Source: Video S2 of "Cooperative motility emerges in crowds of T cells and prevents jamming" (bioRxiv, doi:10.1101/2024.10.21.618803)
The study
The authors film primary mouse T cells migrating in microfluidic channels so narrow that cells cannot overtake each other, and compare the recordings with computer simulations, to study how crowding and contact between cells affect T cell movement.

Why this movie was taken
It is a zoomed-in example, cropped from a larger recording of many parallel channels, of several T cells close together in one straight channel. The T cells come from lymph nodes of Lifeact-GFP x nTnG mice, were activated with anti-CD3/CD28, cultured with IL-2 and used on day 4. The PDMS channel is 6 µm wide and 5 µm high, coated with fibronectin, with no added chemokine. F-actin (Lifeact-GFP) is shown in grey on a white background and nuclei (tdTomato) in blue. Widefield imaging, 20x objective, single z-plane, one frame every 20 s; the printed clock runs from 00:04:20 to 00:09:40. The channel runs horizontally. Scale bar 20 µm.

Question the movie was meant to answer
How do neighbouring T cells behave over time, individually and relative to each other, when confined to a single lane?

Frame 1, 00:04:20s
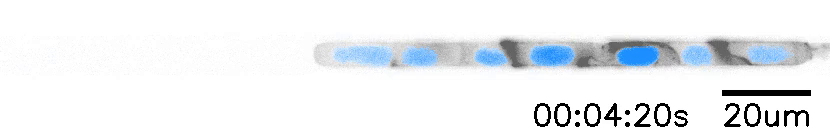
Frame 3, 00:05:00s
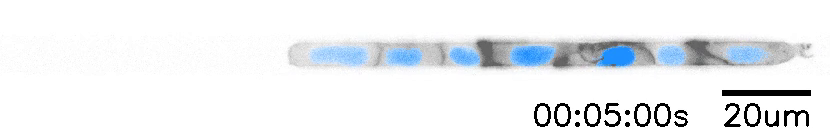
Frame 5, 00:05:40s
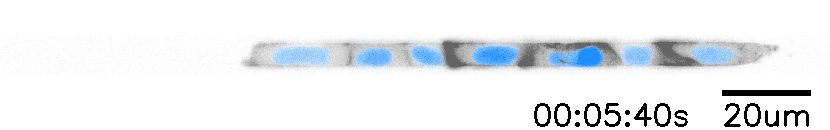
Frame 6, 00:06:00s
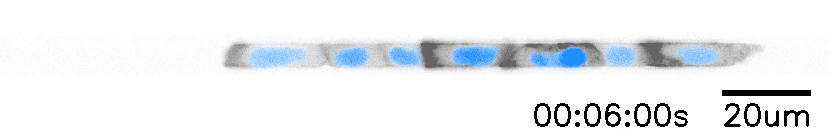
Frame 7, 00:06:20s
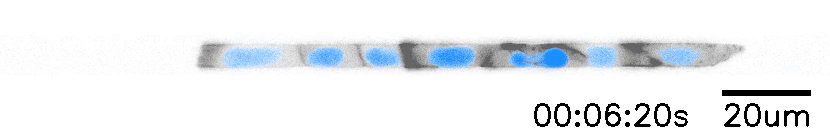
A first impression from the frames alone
The train behaves as three units (1, 2-3-4, 5-6-7) joined by two compliant links. Seen: by my approximate readings, the chain of nuclei gains about 6 µm overall, nearly all in two places. Nuclei 1-2 go from about 13 to 22 and back to about 17.5 µm. Nuclei 4-5 go from about 19 to 22-23 µm. The span of nuclei 2-4 settles at about 28-29 µm after nucleus 3 closes on nucleus 2 early (about 16 to 11-12 µm), and holds while the leader stretches away. Nuclei 5-7 span about 29.5 µm at both start and end, and 6-7 stay near 16-18 µm. Each trio ends in a Lifeact-dense cell (4 and 7) with paler cells ahead (2-3 and 6), although cell 5 is also dense. Inference: dense-fronted cells might act as local engines that keep paler neighbours packed, with joints forming where a cell pulls ahead of the block behind it. This could also be matched self-propulsion with contact inhibition of overlap. The notes treat the train as a single loose chain, and the evidence against pushing comes mainly from the leader and the fifth cell, not from cells 2, 3 and 6.

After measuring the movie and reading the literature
Three groups in a T cell train are temporary
For five minutes seven T cells in a channel look like three units joined by two loose links, but in the same cells followed for 32 minutes that pattern appears only in and around those five minutes, and one of the units later comes apart.

What could not be tested comes first: nothing here perturbs a cell, so pushing by actin-dense cells is untested as a cause, and I did not compare the train with simulations or with many well-tracked trains.

The first reader saw seven T cells as three blocks (1, 2-3-4, 5-6-7) held by two soft links, with dense cells 4 and 7 as engines. Most spacing readings are accurate, and within the clip 1-2 and 4-5 are indeed the best-scoring pair of links. The summary is weaker than it looks. Links 2-3 (-4.6 µm) and 3-4 (+2.65) also change and partly cancel. The early gain at 1-2 is nucleus 2 moving back. Much of the late gain at 4-5 is nucleus 5 shortening: 4-6 grows only 0.9 µm, although a real gap also appears.

Video S1 follows the same seven cells for 97 frames. The proposed links are the loosest pair in 13 of 81 windows, and every one of those 13 overlaps the clip; 0 of 51 later windows show it. Across six consecutive windows the ranking of links is not consistent (Kendall W 0.05, p 0.93). Block 5-6-7 opens to a span of 50.6 µm and then closes. In that one episode pale cell 6 moves at about 10 µm/min away from dense cell 7, which the engine idea does not predict. Nor does it predict a loose 4-5 link, with dense cell 5 right behind cell 4.

Several results limit this. Before the break, four windows are too few to exclude some stability (W 0.29, p 0.34). The window just before the clip resembles it. Block 5-6-7 lasted about 11 minutes past the clip. A second train, lane 42, has a partly stable ranking (W 0.55, p 0.028), its leader link being loosest in 4 of 5 windows, though two of its nuclei may be merged. So I claim changing links for one train only, not for T cell trains in general.

The source paper already reports cohesive, speed-matched trains that sometimes lose cells (Figs 3, 4) and models them with adhesion and force transfer (Fig 5). In what I read it has no sub-unit analysis. The simplest reading is a cohesive, deformable chain; the three-unit structure is a short-lived pattern, partly made by nuclei moving within cells. Whether end cells are generally looser than middle ones needs many trains.

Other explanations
1) Stable units with dense-fronted engines at cells 4 and 7 (about 4%). For: the in-window correlations; 5-6-7 lasting some 11 min beyond the clip. Against: 5-6-7 opens at both links; in one episode (S1 frames 73-76) pale cell 6 moves about 10 µm/min away from dense-fronted cell 7 while cells 1-5 drift slightly back and 7 is still (dense front seen). Dense cell 5 is directly behind cell 4, so the rule predicts a tight 4-5, yet that is a proposed joint. Cause untested without perturbation.
2) Position-dependent looseness: leader and tail links looser, middle tighter (about 15%, can overlap with the best explanation). For: leader link loosest in 4 of 5 windows of lane 42; in the main train tail cells 6 and 7 are the ones that detach. Against: leader link loosest in only 2 of 6 windows of the main train.
3) Purely nuclear movement inside cells or measurement error (about 5% as the whole story). For: nuclei 2 and 5 contribute much of the changes. Against: cell 1's rear visibly thins and a gap opens at 4-5; changes far exceed 0.2-0.4 µm.

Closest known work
Nearest: the source preprint 10.1101/2024.10.21.618803 (opened): the same train; reports cohesion, speed matching and loss of cells from longer trains. Left as new here: only the link-by-link description of this one train, and the negative result on fixed units.
PMC13117676 (opened at keyword passages): single-cell-wide MDCK and MS-1 trains at branches form runs of cells, with coupling mostly local and near the front; differs in cell type, speed and readout.
PMC6510777 (opened at keyword passages): T cells densely packed in microchannels 15 µm or wider; not single file, no spacing analysis in what I read.
PMC10695941 and PMC5814572 (search openings only): a 1D contact-inhibition model and merging/breaking colloid clusters; leads, not tests.

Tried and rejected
Fixed links: rejected for the main train over 32 min, not excluded for lane 42. Dense cells as pushers: no support, not tested by perturbation. Front-to-rear lag: not kept. The leader-minus-last lag asymmetry was +0.15 (block bootstrap 0.08-0.25) in the main train and +0.17 in lane 42, but 0.02 in L378, -0.25 in L240 and -0.13 in L226, with 0.21 in L164; L164 lost its track, L226 included a separate object, L378 was mis-assigned in places and L240 includes joining cells. Lane 42 followed its peaks, but one spacing averages 27.6 µm and a check suggests more than five nuclei, so two may be merged. Per-cell Lifeact front intensity not used: neighbouring dense fronts overlap the measuring window.

